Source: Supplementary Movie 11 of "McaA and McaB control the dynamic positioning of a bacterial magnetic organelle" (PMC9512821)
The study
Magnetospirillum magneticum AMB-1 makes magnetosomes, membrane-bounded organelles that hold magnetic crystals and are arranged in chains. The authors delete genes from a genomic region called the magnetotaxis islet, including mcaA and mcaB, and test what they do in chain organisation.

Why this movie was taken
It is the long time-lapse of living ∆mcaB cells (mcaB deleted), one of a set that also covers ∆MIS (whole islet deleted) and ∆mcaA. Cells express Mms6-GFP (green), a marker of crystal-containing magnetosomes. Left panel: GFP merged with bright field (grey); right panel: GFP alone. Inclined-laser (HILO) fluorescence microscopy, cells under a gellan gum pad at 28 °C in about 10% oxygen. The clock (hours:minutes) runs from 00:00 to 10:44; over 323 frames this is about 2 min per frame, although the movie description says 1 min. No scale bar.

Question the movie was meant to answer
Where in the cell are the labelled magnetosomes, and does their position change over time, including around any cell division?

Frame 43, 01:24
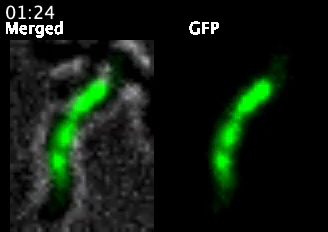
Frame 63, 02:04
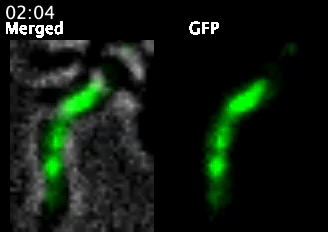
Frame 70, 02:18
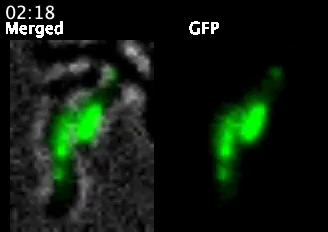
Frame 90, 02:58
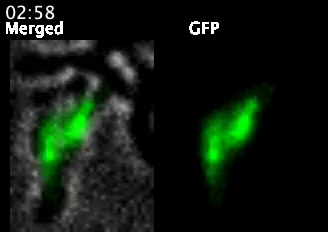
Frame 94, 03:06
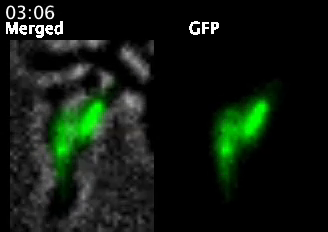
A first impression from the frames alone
After one division, one sister moves its magnetosome segment from the new pole toward midcell and the other does not. Seen: once the cells separate, both ends of the bright daughter's Mms6-GFP segment advance together toward the old pole between about 02:36 and 03:10 while its new-pole end stays put, and the segment then holds. The sister's segment stays near its new pole for over eight hours. Known: in M. gryphiswaldense dynamic MamK recentres split chains, whereas wild-type AMB-1 chains are reported static through division. Inference: without McaB the chain may regain a MamK-driven recentring mode. The sister's failure would then point to a second requirement, such as MamK dynamics in that cell, chain continuity, contact or growth state.

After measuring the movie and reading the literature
One sister cell recentres its magnet chain
In two of two filmed divisions of a bacterium lacking the McaB protein, the chain of magnetic organelles in one daughter shifted toward the middle of the cell while its sister's did not, which the source paper already describes and plots as incomplete, unsynchronised movement.

What is not tested comes first. The movies do not show MamK, there is no ∆mcaB∆mamK or ATPase-dead control, and there are only two ∆mcaB divisions. The cause is therefore the authors' model and inference, not something seen here.

Wild-type AMB-1 keeps its magnetosomes still through division, whereas its relative MSR-1 splits one central chain and moves each half to the middle of each daughter. The reader proposed that in this ∆mcaB cell one daughter does the MSR-1 move and its sister does not.

That is seen, with qualifications. The cells snap apart between frames 69 and 70 and lie side by side. With frames registered on neighbouring cells, the bright daughter's segment moves from 8.7-46.8 px to 18.6-57.8 px along its axis between frames 70-78 and 97-104, while that cell's bright-field edges stay within 2 px. Its centre comes close to the middle of the visible outline. The sister's segment makes no such move; its centre ends closer to its new pole.

Several measurements weaken the first reading. The intensity centroid moves only about 4.5 px, less than the edges, and a dim focus arriving from the old-pole side merges with the segment, so remodelling contributes. The segment does not hold: by frames 261-280 it is back at 17.4-46.0 px, with the old-side halo also shifted by a few px. The sister is not static. The true old pole is under neighbours.

The pattern is one-sided in 2 of 2 ∆mcaB divisions. In Movie 8 one focus moves 14 px to near its cell's middle and the other stays within 1 px beside the new pole. In ∆mcaA Movie 7 both foci move, though 37 and 20 px, so unequal extent is not peculiar to ∆mcaB. In the long ∆MIS and ∆mcaA movies foci separate in 4 of 4 divisions by eye, not pole-referenced. In wild type the subchains are already apart.

The source paper reports this. It cites this very movie for incomplete displacement, magnetosomes that 'do not move synchronously' and are 'randomly positioned', and says McaA impedes positioning in ∆mcaB. Fig. 8d plots one band moving and the other flat. It finds moving MamK zones in only a fraction of ∆mcaB cells; later work links loss of the McaA-McaB interaction to more such cells, with inconsistent directions. The inference of a partly regained centring mode is thus close to the authors' model.

What is left is the pole-referenced measurement and a partial reversal in one cell, which cell motion or rolling could partly explain. I score it as already in the source paper.

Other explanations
Cell sliding, snapping or rolling: about 10%. The cells snap between frames 69 and 70 and then lie side by side, but the bright cell's bright-field edges stay within 2 px in frames 70-104 while the segment shifts. Rolling of a helical cell is not excluded in 2D.
Segment remodelling (merging old-side focus, loss at the new-pole end): about 10% as sole cause, likely a contributor (the small centroid shift favours it). Against as sole cause: the new-pole edge moves 10-12 px at both thresholds.
Growth at the new pole: small; distance between bright-field edges does not increase.
Bleaching or thresholding: does not explain the early shift, since relative thresholds show it and summed axis signal falls only about 10% from frame 70 to 97. May contribute to the sister's late shortening.
Contact or crowding holding the sister: untested.

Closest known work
PMC9512821 (source; opened) is nearest: same movie, same strain, same conclusion. Left as new: only the pole-referenced measurement and the later partial reversal in one cell.
PMC5059902 (opened in passages): MSR-1 chains move pole to midcell at 18.4±1.1 nm/min over about 61 min, by MamK dynamics; mamK D161A chains do not, apart from late random displacement in a minor fraction. Same kind of motion, other species, no McaB.
PMC5550748 (opened in passages): WT AMB-1 chains static, needing MamK ATPase; ∆mamK magnetosomes diffuse. Control state only.
PMC13170167 (opened in passages; preprint PMC12642318 seen in search only): McaA, McaB and MamK co-immunoprecipitate; disrupting McaA-McaB interaction gives more cells with moving MamK zones, in directions that differ between cells. Passages read do not score sisters.

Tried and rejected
Sub-pixel phase correlation gave jumpy shifts; replaced by bounded normalised cross-correlation with GFP masked. Drift rejected (1 px agreement). Duplicate frames: none. Whole-cell sliding in frames 70-104 rejected. Absolute thresholds rejected for the old-pole edge because the merging focus makes it jump. Low-threshold GFP cell ends rejected: sister's light and bleaching. No nm conversion: no scale bar. Not runnable here: MamK imaging, ∆mcaB∆mamK or ATPase-dead controls, membrane dye, more divisions.

